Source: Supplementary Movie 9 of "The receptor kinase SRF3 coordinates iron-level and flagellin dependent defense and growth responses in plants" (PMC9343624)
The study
The authors study SRF3, a leucine-rich repeat receptor kinase of Arabidopsis thaliana, and test its part in root growth, iron homeostasis and responses to bacterial signals. They use mutants, reporter lines and live imaging of seedling roots.

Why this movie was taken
It belongs to the tests of root growth with flg22, a flagellin peptide used to mimic bacterial elicitation; flg20 is the comparison peptide. Both roots are srf3-3, a mutant of SRF3 in the Col-0 background; a separate movie shows wild type. Five-day-old seedlings were moved into a chamber with iron-sufficient medium containing flg20 or flg22 (1 µM) and imaged in brightfield with a 2x objective. There is no fluorescent marker; grey levels are transmitted light. By the printed labels, the left root is in flg20 and the right root in flg22. One image every 5 min for 12 h (145 frames; printed clock 0 to 720 min). No scale is given.

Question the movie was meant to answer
How do srf3-3 roots grow over 12 h in flg22 compared with flg20?

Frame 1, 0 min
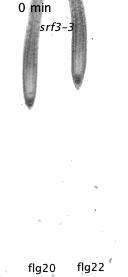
Each of these two srf3-3 seedling roots lengthens from its tip: the meristem supplies small new cells, and cells leaving it expand several-fold along the root axis in the elongation zone, pushing the meristem and cap forward. Expansion depends on turgor and on walls loosened by acidification, so growth rate can change within minutes, whereas changes in cell production take hours to show.

The experiment asks whether flagellin perception alters this growth when SRF3 is impaired. In wild-type Arabidopsis, the receptor kinase FLS2 with its co-receptor BAK1 binds flg22, triggering calcium influx, reactive oxygen production and extracellular alkalinisation, and sustained exposure usually slows root growth. The shorter flg20 serves as the comparison peptide, and iron is sufficient, so iron shortage should not confound the test.

At time zero both tips are tapered and intact, with continuous cell files behind them and no swelling. The dark spot at each apex is probably the columella, where starch-filled amyloplasts block light; the paler tissue just behind it is probably meristem. The roots sit in different media, so they are probably separate recordings shown side by side rather than true neighbours, and growth must be judged by each tip's own advance from here. One still frame cannot show whether either root is already responding.

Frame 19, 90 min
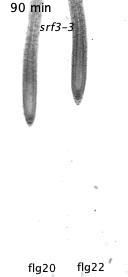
Both srf3-3 roots keep elongating, so in this mutant 90 min of flg22 has not stopped cell expansion. Each tip advances by about one root width, roughly 7% more in flg20, while the older root behind keeps its curve and position. This fits new length being added in the elongation zone, with the meristem and cap carried forward.

The timing gives a hint of divergence. The two tips keep nearly the same pace for the first half hour; then the flg22 root eases by about a fifth and stays there, while the flg20 root eases later and by only about a tenth. So rapid a change would probably reflect altered wall loosening or turgor rather than a depleted meristem. It could be an early flagellin response that does not need SRF3, but settling after transfer slows both roots, and one root per treatment cannot exclude ordinary variation.

Both tips stay tapered and straight, without swelling. The dimming of the pale meristem in both roots is probably a focus or illumination effect, not a flagellin response.

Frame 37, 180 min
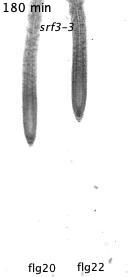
Both srf3-3 roots keep lengthening steadily, so after three hours flg22 still has not shut down cell expansion. The flg22 tip advances a little over one root width and the flg20 tip nearly one and a half, a deficit of roughly 15-20%. Neither root pauses, and both speed up slightly toward the end, so the easing suspected earlier in flg22 has not become a progressive slowdown.

A small, stable gap could mean mildly reduced wall loosening in flg22, or simply two roots with different baseline rates. It does not look like strong growth arrest, and production of new cells has had little time to matter.

Behind the flg20 tip, paler, coarser-textured tissue follows the advancing meristem, probably cells enlarging their vacuoles as they elongate and mature. The flg22 root shows this mainly farther back, but focus could contribute. Both tips remain tapered, with the dark columella carried forward.

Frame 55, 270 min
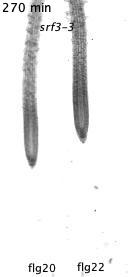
Both srf3-3 roots are growing faster than before, and flg22 is no longer measurably holding elongation back. Each tip advances about one and a half root widths in 90 min without a pause, with flg22 behind by only about 2%, within measurement error. The earlier 15-20% deficit therefore did not persist: it was either transient or ordinary variation. Continued expansion implies that turgor and wall loosening are being maintained in flg22, but without wild type this cannot be credited to loss of SRF3.

Behind the growth zones, root hairs are starting. In the flg22 root, the oldest epidermis in view already carries short projecting hairs; in the flg20 root, small bulges that are probably hair initials now line the older epidermis. They sit where tissue no longer moves apart, marking cells that have largely finished elongating and are differentiating.

The flg22 tip veers a few degrees to one side, suggesting slightly unequal elongation across its flanks. The flg20 tip drifts less in the same direction, so this may be ordinary steering. Both tips remain tapered and unswollen.

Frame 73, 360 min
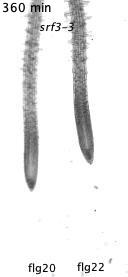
Halfway through the recording, cell expansion in the srf3-3 root in flg22 matches that in flg20. Each tip advances steadily by about one and a half root widths, and flg22 falls clearly behind only if its sideways travel is ignored. The early deficit has therefore not built into sustained inhibition. In both roots the dark band behind the meristem keeps its length. Tissue texture shows that cells begin to accelerate within this band, reach about half the final speed at its rear edge, and go on elongating into the paler, coarser tissue until about six root widths behind the tip. The paler cells are therefore still expanding at first, probably filling with vacuole, and the whole growth zone looks alike in the two roots.

The flg22 root now bends clearly to one side, so cells on the opposite flank must be elongating more. Unequal auxin across the root commonly drives such bending, but touch, gravity or ordinary waving could explain it here. The flg20 tip now runs almost straight, weakening my earlier suggestion of a shared drift.

On older epidermis, bulges have lengthened into recognisable root hairs in both roots, so hair outgrowth also continues in flg22.

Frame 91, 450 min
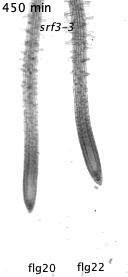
The srf3-3 root in flg22 is now elongating at least as fast as the one in flg20: measured along its slanting path, its tip advances slightly over one and a half root widths, against about one and a half in flg20. Neither pauses. After seven and a half hours, cells are still entering elongation fast enough to sustain growth, so the meristem shows no sign of running out. This weakens the idea of delayed inhibition, though only a wild-type comparison could link it to SRF3.

The flg22 root's bend deepens while older tissue holds its position, so unequal flank elongation continues in the growth zone. The tip nears a particle only at the end, so contact with it cannot have started the bend. The sharper internal cell-layer boundaries probably reflect a focus change as the root moves.

Root hairs lengthen in both roots, clearest in flg22, where bulges nearer the tip have become hairs, so epidermal differentiation follows the advancing growth zone.

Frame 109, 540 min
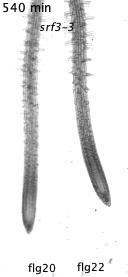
The srf3-3 root in flg22 keeps pace with, or slightly outpaces, the one in flg20: along its slanting path its tip advances about one and a half root widths, against roughly 1.4 in flg20. Both move steadily. After nine hours, sustained expansion at this rate suggests that the meristem is still supplying cells and that turgor and wall loosening are holding up in flg22. The dark bands, where cells start to accelerate, keep nearly the same length, and paler, coarser tissue still elongates for a further stretch behind them, consistent with cells entering and leaving elongation in balance.

The flg22 tip meets the particle and grows past it without pausing or buckling, its cap sliding alongside. The tip's tilt still increases, by about four degrees against six in the previous 90 min, so elongation across the two flanks is becoming more even but is not yet equal. The earlier curve persists in the tissue left behind.

Root hairs emerge farther forward along both roots, so epidermal differentiation still follows the growth zone. The front of clear hairs moves no faster than the tips, so hairs do not come closer to either tip.

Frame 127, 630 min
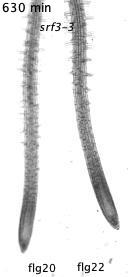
The srf3-3 root in flg22 is now elongating faster than its flg20 partner. Its tip travels about 1.7 root widths along its slant, against nearly 1.4 in flg20, and both advance steadily. After more than ten hours, expansion in flg22 shows no delayed inhibition, but the lead of roughly 20-25% in one root is not evidence that flg22 promotes growth.

The flg20 tip now turns, in the opposite direction to the flg22 root's earlier bend, so its two flanks are also elongating unequally. The control therefore also steers, which weakens any link between the earlier flg22 bend and flagellin. The flg22 tilt stays nearly constant.

In flg20, coarse, paler tissue has moved about a third of a root width closer to the tip, and cells there reach full speed sooner, at about 5.5 rather than 6 root widths behind it. Those cells are therefore leaving elongation earlier, which fits that root's gentle slowing. In flg22 the dark band and the growth zone keep their lengths, so its gain in speed comes from stronger expansion within the same zone. In flg20, hairs now project from epidermis that was nearly smooth 90 min ago, as differentiation catches up.

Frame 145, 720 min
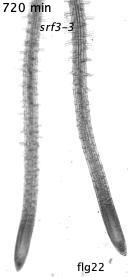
By the end of 12 h, the srf3-3 root in flg22 is still speeding up and has widened its lead. Its tip travels about 1.8 root widths along its slant, against about 1.3 in flg20. Part of that gap comes from the flg20 root easing since its mid-movie pace. Summed over the recording, the two paths are similar, roughly eleven to twelve root widths each, so flg22 caused no sustained inhibition here. That would fit SRF3 being needed for flagellin-induced growth restraint, but the claim rests on the wild-type movie and replicate roots.

In flg22 the growth zone still ends about six root widths behind the tip, yet tissue leaves it faster than before, so cells are expanding more strongly rather than for a longer distance. In flg20 the zone stays short, ending about 5.5 root widths back, and tissue leaves it more slowly. Neither meristem looks exhausted, though cell production itself is not visible.

The flg20 tip continues on its slant, while the flg22 tip holds its angle. The foremost clear hairs have barely moved forward in either root, so hair outgrowth lags the advancing tips over this interval.

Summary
Each srf3-3 root grows because its meristem supplies cells that then elongate under turgor as their walls loosen, driving the tip forward. Older tissue stays in place and differentiates. Over 12 h both roots grew without a visible pause, each tip travelling about eleven to twelve root widths. The flg22 root eased after about 30 min and lagged by roughly 11% over the first 180 min, matched flg20 from then to 360 min, then pulled ahead as it sped up and flg20 eased. Hairs were already short projections on the oldest flg22 epidermis at 270 min, and were recognisable in both roots by 360 min. Unequal flank elongation bent the flg22 root from about 200 to 580 min, by about 20 degrees. The flg20 root turned the opposite way after 540 min. Both tips stayed tapered and unswollen, so cell supply and expansion were probably maintained. FLS2 signalling, pH, calcium and reactive oxygen were not visible, so whether the flg22 root perceived the peptide remains unknown.

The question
In this pair, srf3-3 grew about as much in flg22 as in flg20. The 0, 180 and 360 min frames show a small early deficit that stops growing; 540 and 720 min show flg22 catching up and then leading, by about 20% over the second half. Total path lengths, following the slant, differ by only about 6%, in favour of flg22. In the companion wild-type movie, the flg22 root travelled about 21% less than its flg20 partner and was slower in every 90 min interval, while the wild-type and srf3-3 flg20 roots grew almost equally. The contrast fits SRF3 being needed for flagellin to restrain growth, and later replicated work also found the early root response to flg22 altered in srf3-3 and restored by SRF3 (PMC13666039). These movies alone have one root per condition and no growth rate before treatment, so they cannot establish it or explain the early lag.

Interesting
The foremost clear hairs in flg22 stay at nearly the same place from 540 to 720 min while the tip moves on more than three root widths, widening the hair-free stretch; flg20 gains hairs farther forward. Hair outgrowth may simply lag faster elongation, or initiation may have uncoupled from it. Confidence is low to moderate, since hairs can lie out of focus. Replicates with a hair-cell reporter and optical sections would test it.

The flg22 bend is probably not a flagellin response. The wild-type flg22 root bends the same way by a similar angle, but so do srf3-3 and wild-type roots on iron-sufficient medium without peptide in the companion iron movies. The roots also appear to be separate recordings placed side by side, so mutual avoidance is unlikely. Ordinary skewing or waving is the simplest reading; growing many roots in rotated chambers would test it.

The two roots change speed in different ways. From 360 to 720 min the flg22 growth zone keeps its length while tissue leaves it about a fifth faster, so cells expand more strongly; in flg20 the zone shortens by about half a root width as growth eases, so cells stop expanding sooner. Confidence is moderate for the pattern and low for any link to treatment. Tracking marked cells with membrane and vacuole markers would test it.

